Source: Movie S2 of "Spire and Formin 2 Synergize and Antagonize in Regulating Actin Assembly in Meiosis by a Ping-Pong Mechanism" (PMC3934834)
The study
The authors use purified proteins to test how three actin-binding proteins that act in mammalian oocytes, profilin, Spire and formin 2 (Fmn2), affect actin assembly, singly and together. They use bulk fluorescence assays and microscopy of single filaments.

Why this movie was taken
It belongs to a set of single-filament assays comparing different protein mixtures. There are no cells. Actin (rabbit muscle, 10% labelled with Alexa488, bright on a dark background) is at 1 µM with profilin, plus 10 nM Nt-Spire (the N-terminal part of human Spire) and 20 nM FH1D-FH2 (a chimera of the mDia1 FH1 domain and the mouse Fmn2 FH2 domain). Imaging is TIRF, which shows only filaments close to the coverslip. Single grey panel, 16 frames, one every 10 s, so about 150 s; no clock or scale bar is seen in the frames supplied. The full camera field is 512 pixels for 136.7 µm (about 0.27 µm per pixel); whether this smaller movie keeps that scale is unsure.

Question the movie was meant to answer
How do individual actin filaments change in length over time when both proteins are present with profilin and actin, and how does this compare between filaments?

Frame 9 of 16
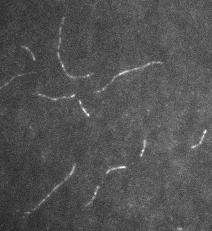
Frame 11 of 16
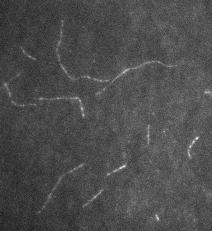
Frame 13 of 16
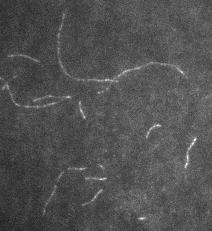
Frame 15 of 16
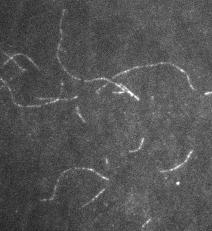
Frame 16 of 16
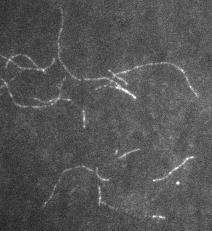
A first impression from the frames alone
One barbed end runs, pauses and runs again. Seen: the filament is nearly static to frame 11, gains about a third by frame 12, holds its length through frames 12-14, then lengthens in each of the last two intervals. Each run adds about as much as the central filament does per 10 s. The intermediate level is flat, not a slow ramp, and the last gain extends a dimmer lower tip. Monomer depletion cannot explain this, because other ends keep growing during the pause. Inference: the end repeatedly exchanges between a formin-driven state and an inhibited state (Spire-held, or both proteins sharing a stalled end). This would mean that one handover to formin is not final and that occupancy cycles within tens of seconds.

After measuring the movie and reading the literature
An actin filament grows in separate bursts
One actin filament creeps, jumps, holds for about 20 seconds and then runs again, which is the stop-and-go growth the paper already reports, and the paper's own figure marks this filament as an example.

An actin filament at the right edge of a Spire plus formin mixture grows in bursts. Two different tracers agree: it creeps to about 25-26 px by frame 11, is 33-34 px at frame 12, holds at 33-36 px to frame 14, then reaches 42 and 50 px. Frame 11 is the weak point (±2 px), but frames 9 and 10 agree with it. Only the lower-left end extends. The fast intervals, 79 and 74 subunits/s, resemble steady fast filaments in the field (59 and 73); a slow neighbour gives 7.9. Run-hold-run appears in 2 of 5 traced filaments, the second less securely. The observation is real, except that the filament was not static before frame 11 but grew at about the speed of a free end.

Three tests the mechanism needs are missing or imperfect. Pauses with formin alone could not be compared, because long dim filaments in Movie S1 were traced too badly. There are no labelled proteins. And a hidden tip is not fully cleared: faint signal lies beyond the tip in frames 12-14. Most of it is a fixed background patch; after subtraction a weak residue remains, 8-11 grey levels against 43-53 for a visible tip. I therefore give the hidden tip about 17%. Annealing at frame 12 is less likely, with a bright step segment for it and no visible partner against it.

Exchange between a formin-driven and a non-fast state remains the best account, about 68%. What occupies the end is untested: estimates of the hold run from 2.5 to 11 subunits/s, which cannot separate a capped end from a free one.

The paper already reports this. Its abstract and results describe alternating fast and arrested growth, citing this movie. Figure 4C puts green 'alternating' arrowheads on this very filament, Figure 6B shows staircase kymographs, and Figure 9 draws the cycle. The reader's inference that one handover is not final is the paper's ping-pong mechanism. Similar reversible arrest is known for mDia1 with capping protein.

Loose ends: the published rates imply runs of about 140 s and Spire dwells of about 60 s, longer than here, but one filament picked for switching cannot test that. The early creep looks like free-end growth, whereas the paper saw no slow phases in flow. I score it low: real, but published with this filament marked.

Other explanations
Tip outside the TIRF field in the hold (about 17%). For: faint signal beyond the tip in frames 12, 13, 14 (p = 0.003, 0.028, 0.018 raw; 0.050, 0.028, 0.007 after removing the fixed background patch) and not in frames 15-16; unanchored filament; unstable brightness of the step segment. Against: most of the haze is a fixed patch present before the tip arrived; the residue is 8-11 grey levels against 43-53 for the visible tip segment; frame 10 also scores (p = 0.043), and length stays level while shape changes. The p values are uncorrected for 8 frames. || End-to-end annealing at frame 12 (about 8%). For: one-interval jump with a bright segment; slow filaments tend to be brighter per length (2.36 at 15-25 px against 1.96 above 40 px, overlapping in range). Against: no partner seen near the tip in frame 11; the jump equals one formin interval. || Pause of a formin-bound end without Spire: untested, S1 unusable; the Fig 5B formin-alone kymograph runs long without a visible stall. || Monomer depletion: rejected, the same end later runs at 74 subunits/s.

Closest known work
PMC3934834 (source; text and Figs 4, 5, 6, 9, S5 opened): same filament, same phenomenon, same mechanism; nothing in the reader's claim is left as new. PMC3934830 (synopsis; opened): restates alternating formin- and Spire-bound phases. PMC4660058 (opened at passages): mDia1 and capping protein share an end, fast growth stops and resumes; different partner. PMC4660045 (opened at passages): mDia1/capping protein 'decision complex', zero growth when both are bound, resumption after capping protein leaves. PMC4506460 (opened at passages): review of the Spire/formin 2 kick-off.

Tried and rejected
Threshold skeletons fragmented the filament. A check returned no output and was rerun as a check. The retrace in a check truncated long dim filaments: S1 both, S2 centre and late lower-left gave false shortening, so their pause counts were discarded; it held for the target. Lower-left over the whole movie: residual 6.4 px, used only for frames 1-9. Brightness as a readout of growth mode: not decisive. Raw haze beyond the tip looked like a hidden tip, but largely reflects a fixed patch once frames 1-9 are subtracted; a weak residue remains.

